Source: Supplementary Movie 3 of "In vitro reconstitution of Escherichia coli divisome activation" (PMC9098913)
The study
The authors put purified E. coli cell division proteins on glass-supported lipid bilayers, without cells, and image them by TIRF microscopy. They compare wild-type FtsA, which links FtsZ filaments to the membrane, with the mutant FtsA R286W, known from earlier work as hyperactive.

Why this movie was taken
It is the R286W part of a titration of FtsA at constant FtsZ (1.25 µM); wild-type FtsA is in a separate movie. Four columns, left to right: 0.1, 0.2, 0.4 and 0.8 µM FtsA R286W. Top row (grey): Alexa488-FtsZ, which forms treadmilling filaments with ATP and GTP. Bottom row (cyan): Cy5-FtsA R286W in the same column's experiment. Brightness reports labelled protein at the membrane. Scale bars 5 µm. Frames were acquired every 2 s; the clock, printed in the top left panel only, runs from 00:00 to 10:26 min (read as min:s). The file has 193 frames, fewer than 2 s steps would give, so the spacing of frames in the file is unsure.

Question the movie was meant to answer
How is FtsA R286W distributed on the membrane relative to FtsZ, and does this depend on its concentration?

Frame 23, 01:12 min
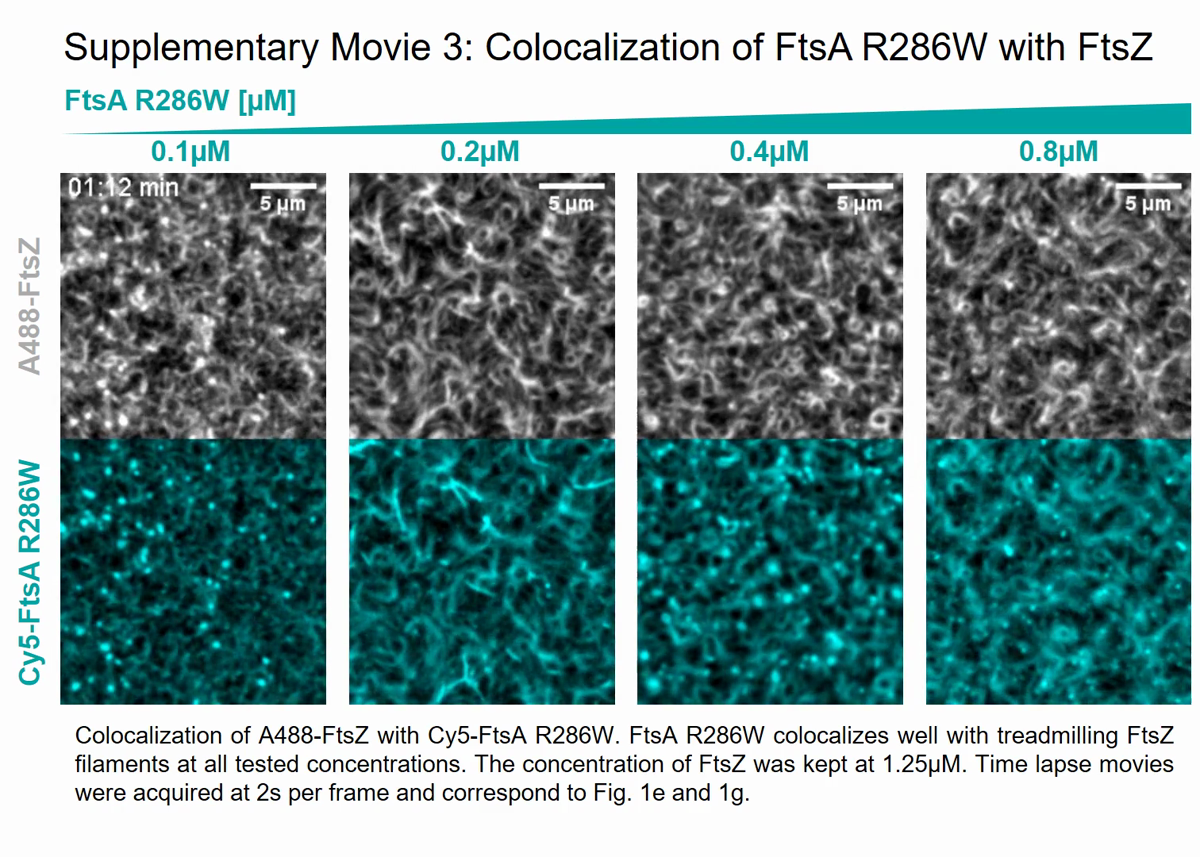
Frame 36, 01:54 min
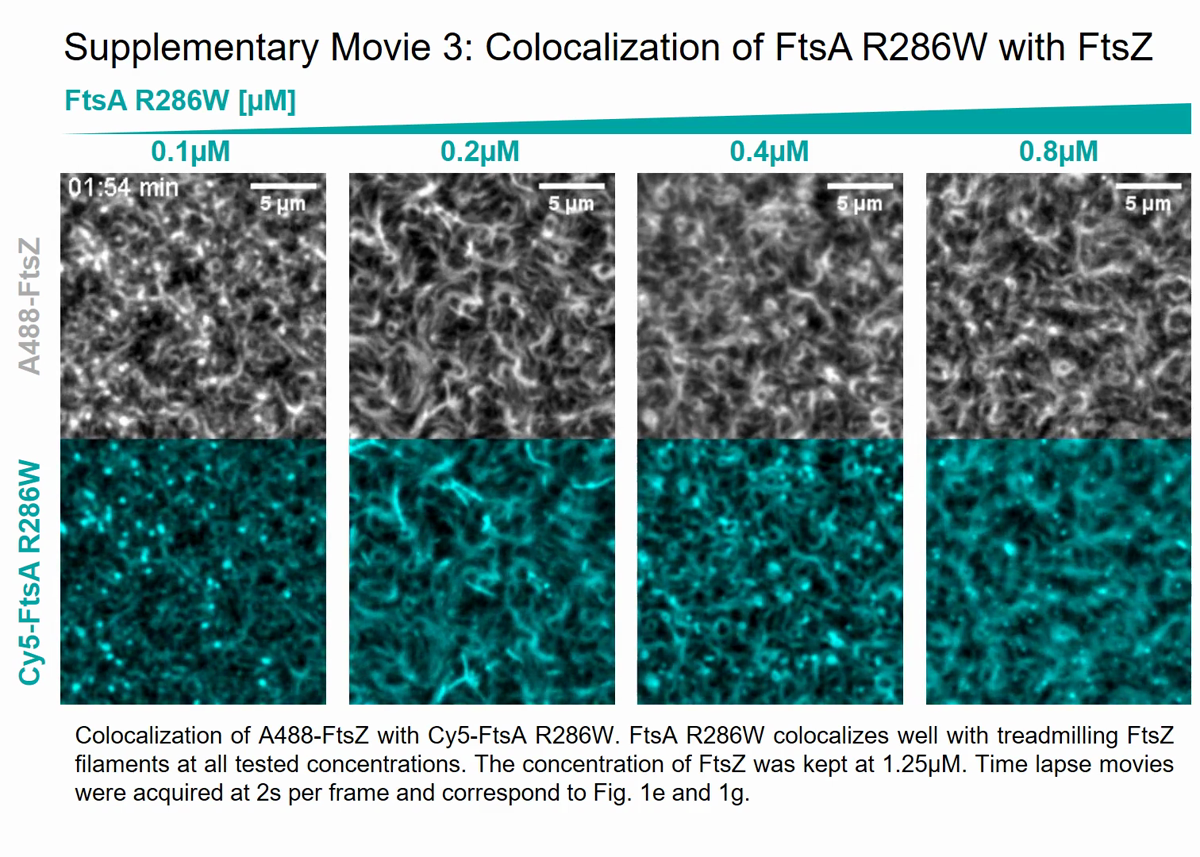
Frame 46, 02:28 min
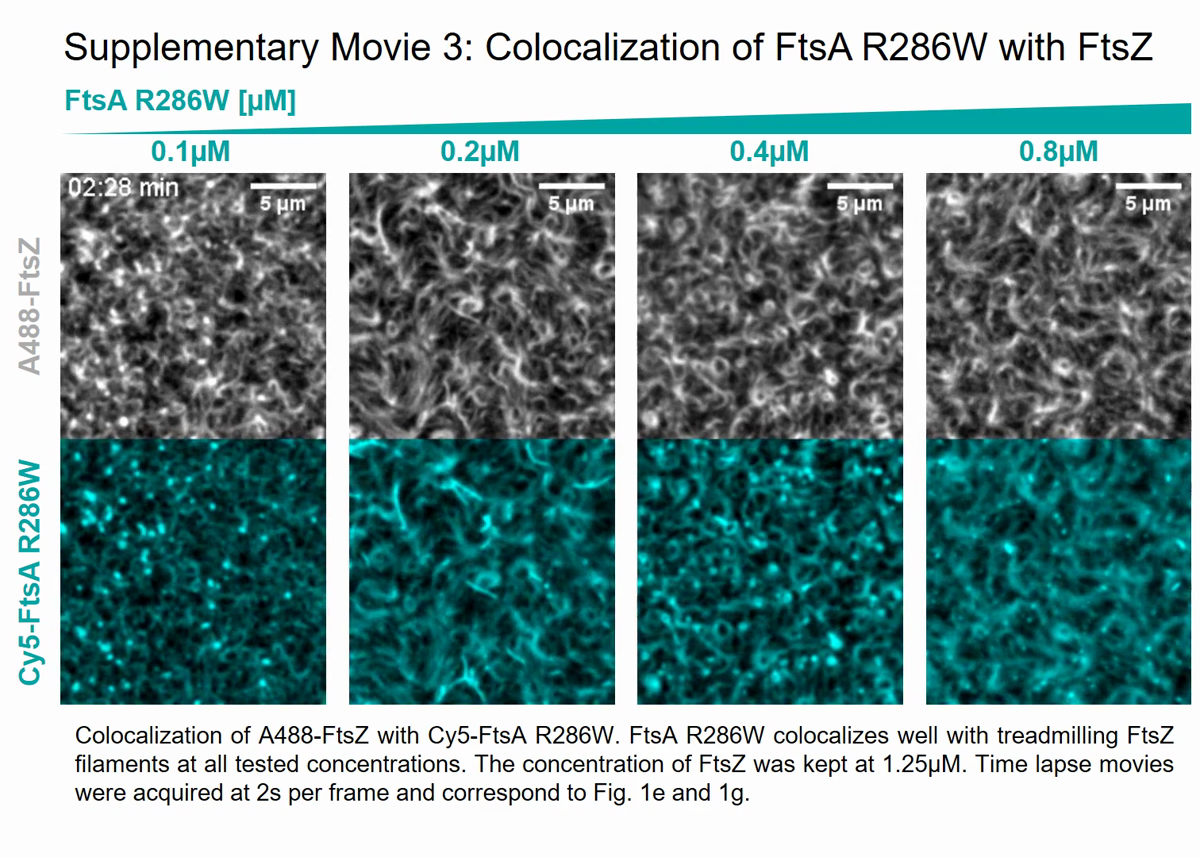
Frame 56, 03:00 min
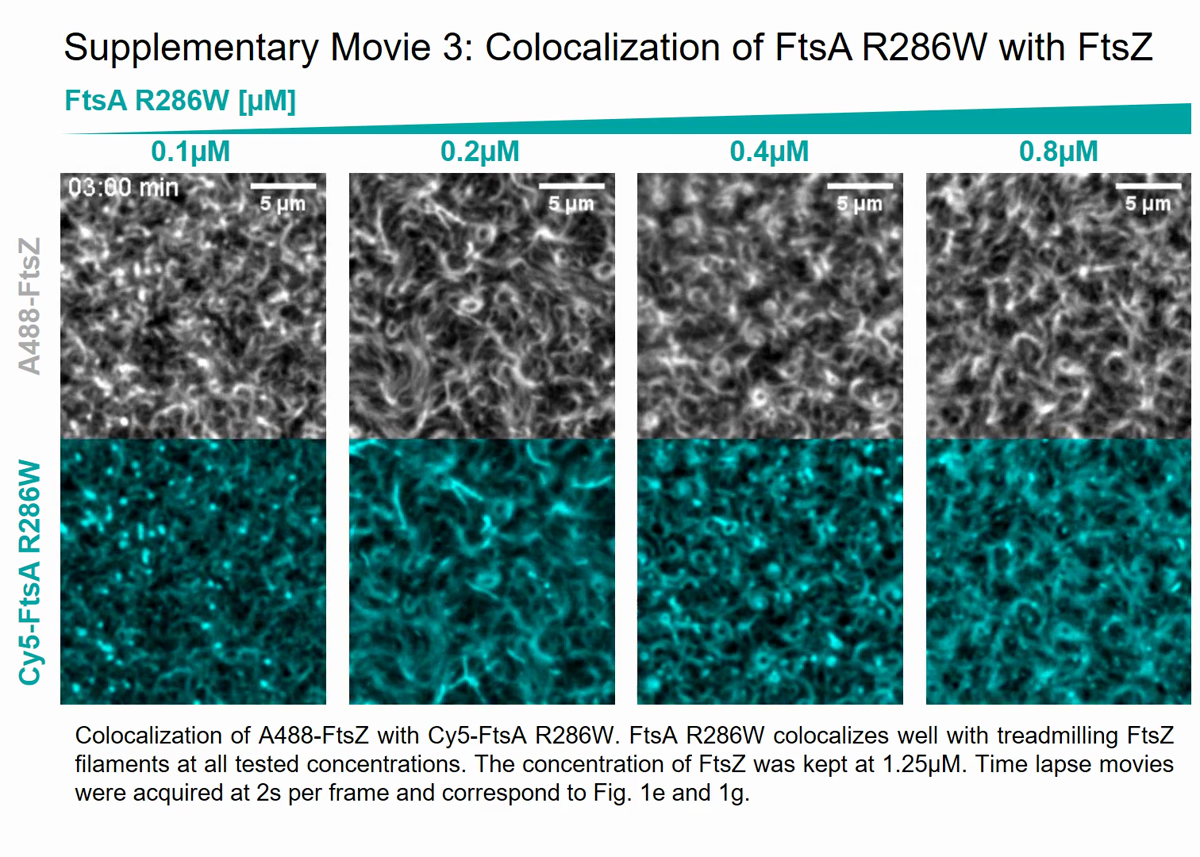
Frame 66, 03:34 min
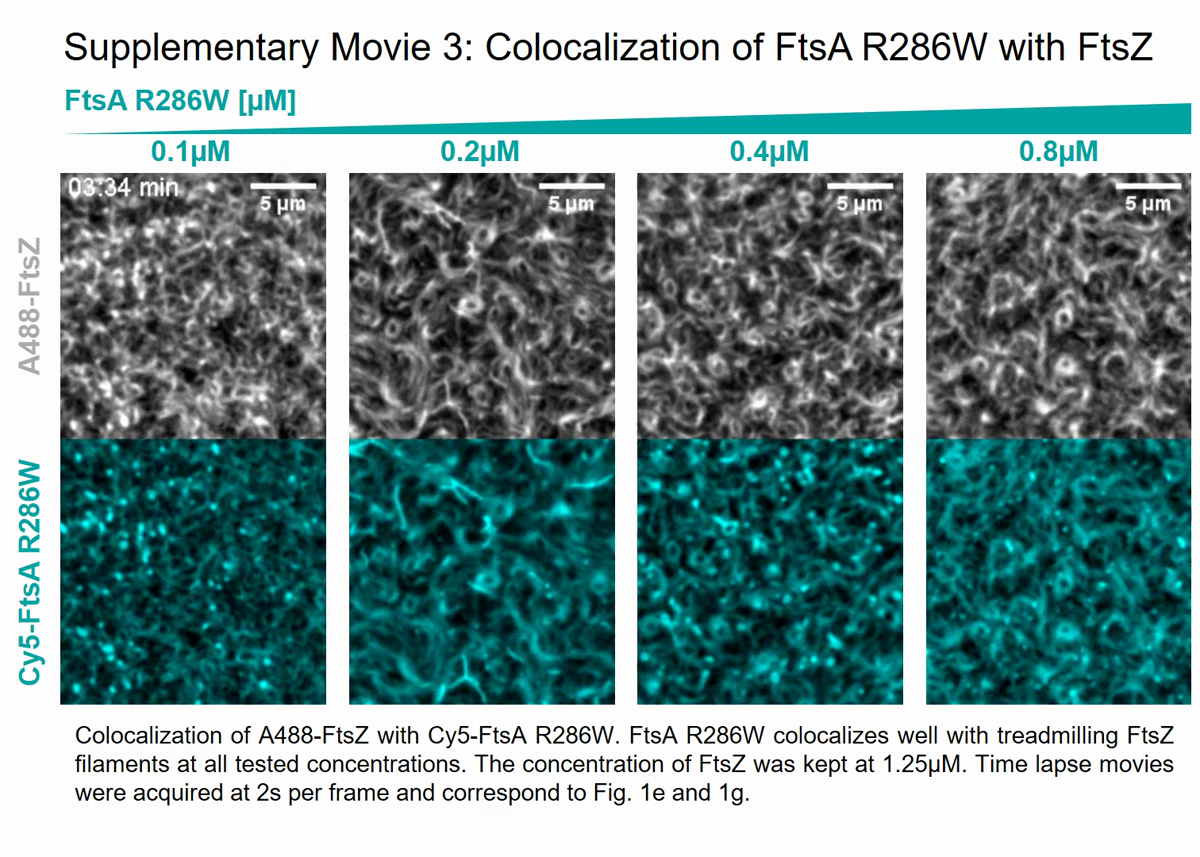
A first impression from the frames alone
At the highest anchor supply, FtsA R286W builds two compact rod-like assemblies that stay in place and stand out more with time. Seen: one bright FtsA spot recurs at the same place from about 00:52 to the end. A second becomes obvious nearby at about 06:00 and also lasts. Both are short rods by the last two minutes. They stay distinct around 08:20, when the rest of FtsA is hazy. FtsZ has a bright short rod at the first site late in the movie; its match at the second is less certain. The notes credit lasting puncta mainly to 0.1-0.4 µM. Known: R286W weakens FtsA self-interaction, so slowly growing FtsA-rich bodies are not what simple loss of self-assembly predicts. Inference: a minority may form stable FtsA-FtsZ bundles or FtsA assemblies that do not follow treadmilling. Aggregates or membrane defects are the plain alternative.

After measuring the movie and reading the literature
Straight stationary FtsA-rich rods appear among FtsZ filaments
In one field of constantly rearranging FtsZ filaments, at least four stationary, straight rods rich in the hyperactive anchor protein FtsA R286W are present by the end, three of them where there had been only a small spot or almost nothing, and one similar rod lengthens in a second experiment.

What would settle the cause could not be run: no lipid dye, no R286W alone at 0.8 µM, no washout and no bleaching of rods. What follows separates what is seen from what is inferred.

FtsA links FtsZ filaments to the membrane, and R286W is usually described as less self-associating. At 0.8 µM most of it follows FtsZ. The reader saw two exceptions, and both are real: 2 of 2 persist and end as straight rods, visible by eye and in medians that erase moving filaments. Two more were tracked and two shorter ones seen. They move only with the field drift.

Of four tracked rods, three replace a spot or near-empty site. Only R2 builds up over tens of frames, from about 21-34 to 133-143 in normalised FtsA. R3 doubles in about ten frames while a filament crosses it, then dims in the last window. R4 appears near full length and plateaus. R1 was elongated from the start, lost half its signal and regrew. R2 and R3 enlarge during a mild FtsA blur, but remain long when sharpness returns. A strict count at 0.8 µM rises from 0 to 5; at 0.1 and 0.4 µM it does not rise steadily, and the rods are not confined to 0.8 µM.

FtsZ is in the rods. Relative to FtsA it is lower than in filaments in 4 of 4, although choosing rods by their FtsA biases this, and R1 holds more FtsZ than an average filament at times.

There is one clear repeat among five other movies opened. In Movie 8, with FtsNcyto, one rod at 0.4 µM extends from a spot to about 1.8-2.2 µm. Two rods at 0.8 µM precede the filament pattern and later vanish. Wild-type FtsA scores 2-4 'rods' at 0.4 µM by the same census; by eye they are neighbouring round spots. R286W alone at 0.4 µM shows round spots, which counts against easy self-assembly.

I favour FtsA R286W-rich rigid assemblies (about 50%) over caught FtsA-FtsZ bundles (30%) and landing aggregates or lipid tubes (15%). Polymerisation and internal order are inferred.

The source text, Fig. 1 and Fig. 2, movie descriptions and the peer-review passages read do not report rods on the bilayer; Figs S1-S5 were unavailable. The nearest paper opened, PMC7613929, shows R286W arcs and short curved filaments by electron microscopy, and double filaments with FtsN. Schoenemann 2018 could not be opened. What is left as new is a small number of live, micrometre-long rods of unknown make-up.

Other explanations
1. FtsA-FtsZ bundle held where treadmilling filaments are caught on an FtsA spot: about 30%. For: filaments cross R2 and R3 when they enlarge; FtsZ is in the rods. Against: FtsZ per FtsA is low in R3 and R4; two Movie 8 rods precede the filaments.
2. Preformed aggregates, lipid tubes or debris landing or lying down: about 15%. For: many adsorbed spots before filaments, the abrupt R3 and R4 events, disappearance of the early Movie 8 rods. Against: gradual extension of the Movie 8 rod over about 60-80 frames. No lipid dye, so not excluded.
3. Focus, contrast or averaging artefact: under 5%. For: FtsA sharpness dips when R2 and R3 enlarge. Against: they stay long when sharpness returns, the object count does not rise with them, and a second experiment shows a rod.
4. FtsNcyto cross-linking FtsA: could explain Movie 8, cannot explain Movie 3, which has no FtsN.

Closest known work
Nearest opened: PMC7613929. Electron microscopy of E. coli FtsA on lipid monolayers; R286W alone gives arcs and curved, short, single filaments, and many double filaments with excess FtsN peptide. Same: R286W polymerises on lipid. Left as new: micrometre-long straight rods seen live among FtsZ filaments, 4 tracked without FtsN and 1 lengthening with FtsN; their link to those filaments is untested.
PMC11323482 (opened): in vivo cross-linking of double-stranded FtsA; cites R286W as arc-forming; the passages read show no micrometre rods in vitro.
PMC9098913, source (opened): reports loss of cytoplasmic rods in these mutants, the opposite expectation.
PMC5508204 (not opened, search summary): wild-type minirings, not straight polymers.
PMC6181759, Schoenemann 2018 (tried, not in the open collection): gain-of-function FtsA oligomers and FtsZ bundling; possibly the nearest, unchecked.

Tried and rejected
FtsA/FtsZ comparison with crops misaligned by 4.3 px made rods look FtsZ-free; redone. First Movie 8 census used wrong rows; redone. An edge 'object' in a check is the panel border. Rejected: rods special to 0.8 µM; steady brightening of R1; a steady rise of rods at every concentration (0.1 and 0.4 µM do not show it); the census as a clean wild-type contrast (0.4 µM wild type scores 2-4); growth of the whole object population (median length 0.42 to 0.51-0.60 µm, 90th percentile 0.69 to 1.15 µm; summed area 496 to 852, then 750).

